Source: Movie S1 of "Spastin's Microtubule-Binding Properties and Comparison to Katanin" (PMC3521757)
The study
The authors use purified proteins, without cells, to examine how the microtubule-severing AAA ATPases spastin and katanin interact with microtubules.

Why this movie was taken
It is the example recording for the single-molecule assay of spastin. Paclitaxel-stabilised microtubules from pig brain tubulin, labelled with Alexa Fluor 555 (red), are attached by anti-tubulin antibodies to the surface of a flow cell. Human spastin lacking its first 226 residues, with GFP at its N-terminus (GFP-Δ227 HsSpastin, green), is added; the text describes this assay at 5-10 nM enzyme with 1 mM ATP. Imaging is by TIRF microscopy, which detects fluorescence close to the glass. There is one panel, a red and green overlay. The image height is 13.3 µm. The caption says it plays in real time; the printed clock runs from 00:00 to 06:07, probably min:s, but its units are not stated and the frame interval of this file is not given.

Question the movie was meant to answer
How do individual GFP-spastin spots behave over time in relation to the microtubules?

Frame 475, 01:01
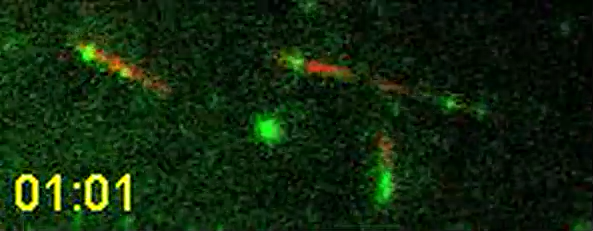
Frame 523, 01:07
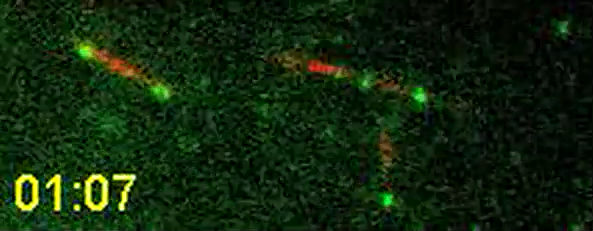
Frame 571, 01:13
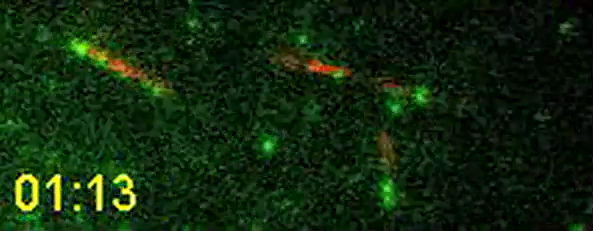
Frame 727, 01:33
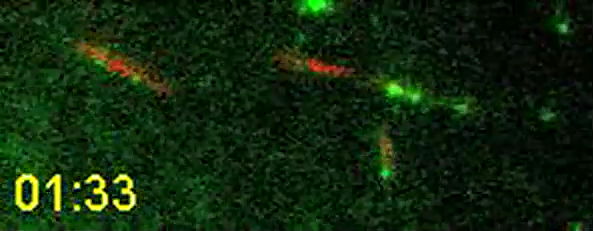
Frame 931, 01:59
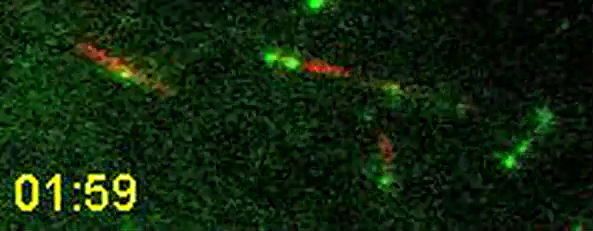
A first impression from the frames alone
Spastin repeatedly returns to and dwells at the apparent gap in the lattice. Seen: GFP-spastin sits in or at the edge of the same faint gap at 00:57-00:59, 01:07, 01:23, 02:58-03:12, 03:26, 03:50, 04:32 and 04:43-04:54. Some stays last several seconds, and the place remains within about half a micrometre. Inference: the gap may be a junction between end-joined microtubules, a stretch with lattice defects or missing protofilaments, or simply an unlabelled segment. Spastin could be held longer at a defect because contacts or tubulin tails are exposed differently there. That would link its search to where it starts to extract tubulin. The notes used these visits only as evidence that lattice runs through the gap, not as a possible preferred site. Spastin may also just be easier to see there because tubulin signal is weak.

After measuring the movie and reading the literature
Spastin shows no proven preference for microtubule gap
Spots of the microtubule-cutting enzyme spastin really do visit a faint stretch of one microtubule, but they land there about as often as on neighbouring stretches and any longer stay is within what chance gives, so this movie does not show that the faint stretch is a favoured site.

Spastin must find a place on a microtubule from which to pull out tubulin. If it lingered at joints or damage, that would matter. The first reader saw green spastin return to one faint stretch of the second microtubule. The decisive test, many microtubules with marked joints or defects, cannot be run here; what follows is one gap on one filament.

The visits are real. Red falls to a minimum near x=360 px while green spots land on and cross the stretch, and a spot is there at nearly all listed times. But most lie on the right-hand slope of the dip, and they spread over 1.2-1.7 µm, more than the half micrometre stated. The 02:58-03:12 dwell is the end of one mobile spot that came in from brighter lattice.

Measured in the green channel alone, 20 of 127 landings fell in the gap, against 16.9 if the same tracks were placed at random. Occupancy was 95 s against 79 s, and the mean visit 4.3 s against 3.6 s (p 0.24-0.27). Equal windows elsewhere gave 9-24 landings, 41-113 s and 2.1-5.9 s. The longest stays, 46, 36 and 30 s, are outside the gap, and spots do not move more slowly in it.

Some results lean the other way. Across 18 analysis settings, dwell and occupancy were always above the random mean, and 5 of 72 correlated tests reached p≤0.05, the lowest being 0.012 in a window chosen after seeing the data. Six of 38 long tracks cluster at the gap edge, but a cluster that size arises by chance somewhere on the filament (corrected p=0.65). Simulations show that a roughly twofold preference would be caught, whereas 1.6-fold would often be missed by the dwell measures. So a modest longer stay is not excluded; a strong preference is unlikely. Two other S1 filaments have more green where red is weak, while one in S2 (katanin) has the opposite.

The simplest account, inferred, is ordinary landing and diffusion on unevenly labelled lattice, with green catching the eye where red is missing. What the gap is made of is untested. The source paper reports diffusion without bias and a 10 s dwell pooled over the lattice and only speculates about favourable sites; Figs 2-4, 6, 7 and S3-S5 do not compare spastin dwell with tubulin intensity. Attraction to damaged lattice is already discussed for katanin, and enrichment at dim tubulin for SSNA1. The idea is reasonable; this movie does not establish it.

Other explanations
1. Modest or very local trap at x≈362-376 px (junction or defect), acting on dwell, not on arrival: for, mean visit 1.15-1.7 times the null and lowest p 0.012, six long tracks there; against, window picked after seeing the data, corrected p=0.65, similar clusters elsewhere (x 269-294, 337-348, 391-402), no local slowing. About 15%.
2. Green easier to see where red is weak: likely why the reader noticed it (inference). As sole cause in the measurement it is disfavoured: green-channel p99 is 160-176 on the brightest red and 189-208 in the gap, though red-green crosstalk from the display or codec is present (correlation 0.08-0.93) and not fully removed. Acts with the leading explanation.
3. Spot stuck on glass: under 3%; gap spots lie on the axis and move several pixels, and most glass windows are empty.
4. One molecule bleaching or blinking split into several visits: possible for 2106-2146 and 2166-2281; it would lower the independent count further.

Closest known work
PMC3521757 (source, opened): same movie; diffusion, dwell and landing pooled over the lattice, no site preference. Nearest opened paper.
PMC10095862 (opened in passages): review saying katanin has strong affinity for damaged lattice in vitro; same idea, different enzyme. It cites PMC3093562 (Diaz-Valencia 2011) and PMC1302079 (Davis 2002), both attempted and not readable here.
PMC8798045 (opened in passages): SSNA1 enriched at low-tubulin-intensity regions and at spastin-induced damage; a different protein.
PMC6618852 (opened, only reference list matched).
PMC13229199 (abstract only): tubulin exchange at spastin nanodamage, not spastin dwelling at existing gaps.
Left as new: nothing established.

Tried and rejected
Thresholds 30/45/60, linking gaps 3/10 samples, three gap widths: 5 of 72 tests p≤0.05, none stable across settings. Tracker-free occupancy at 30-80: the next window is busier than the gap at every threshold. Reader's interval only. Fine-scale clustering, corrected p=0.65. Red-green relation: S1 -0.25, +0.20, -0.64; S2 0.08, -0.08, +0.57. Local slowing: none. Enrichment simulation as positive control.

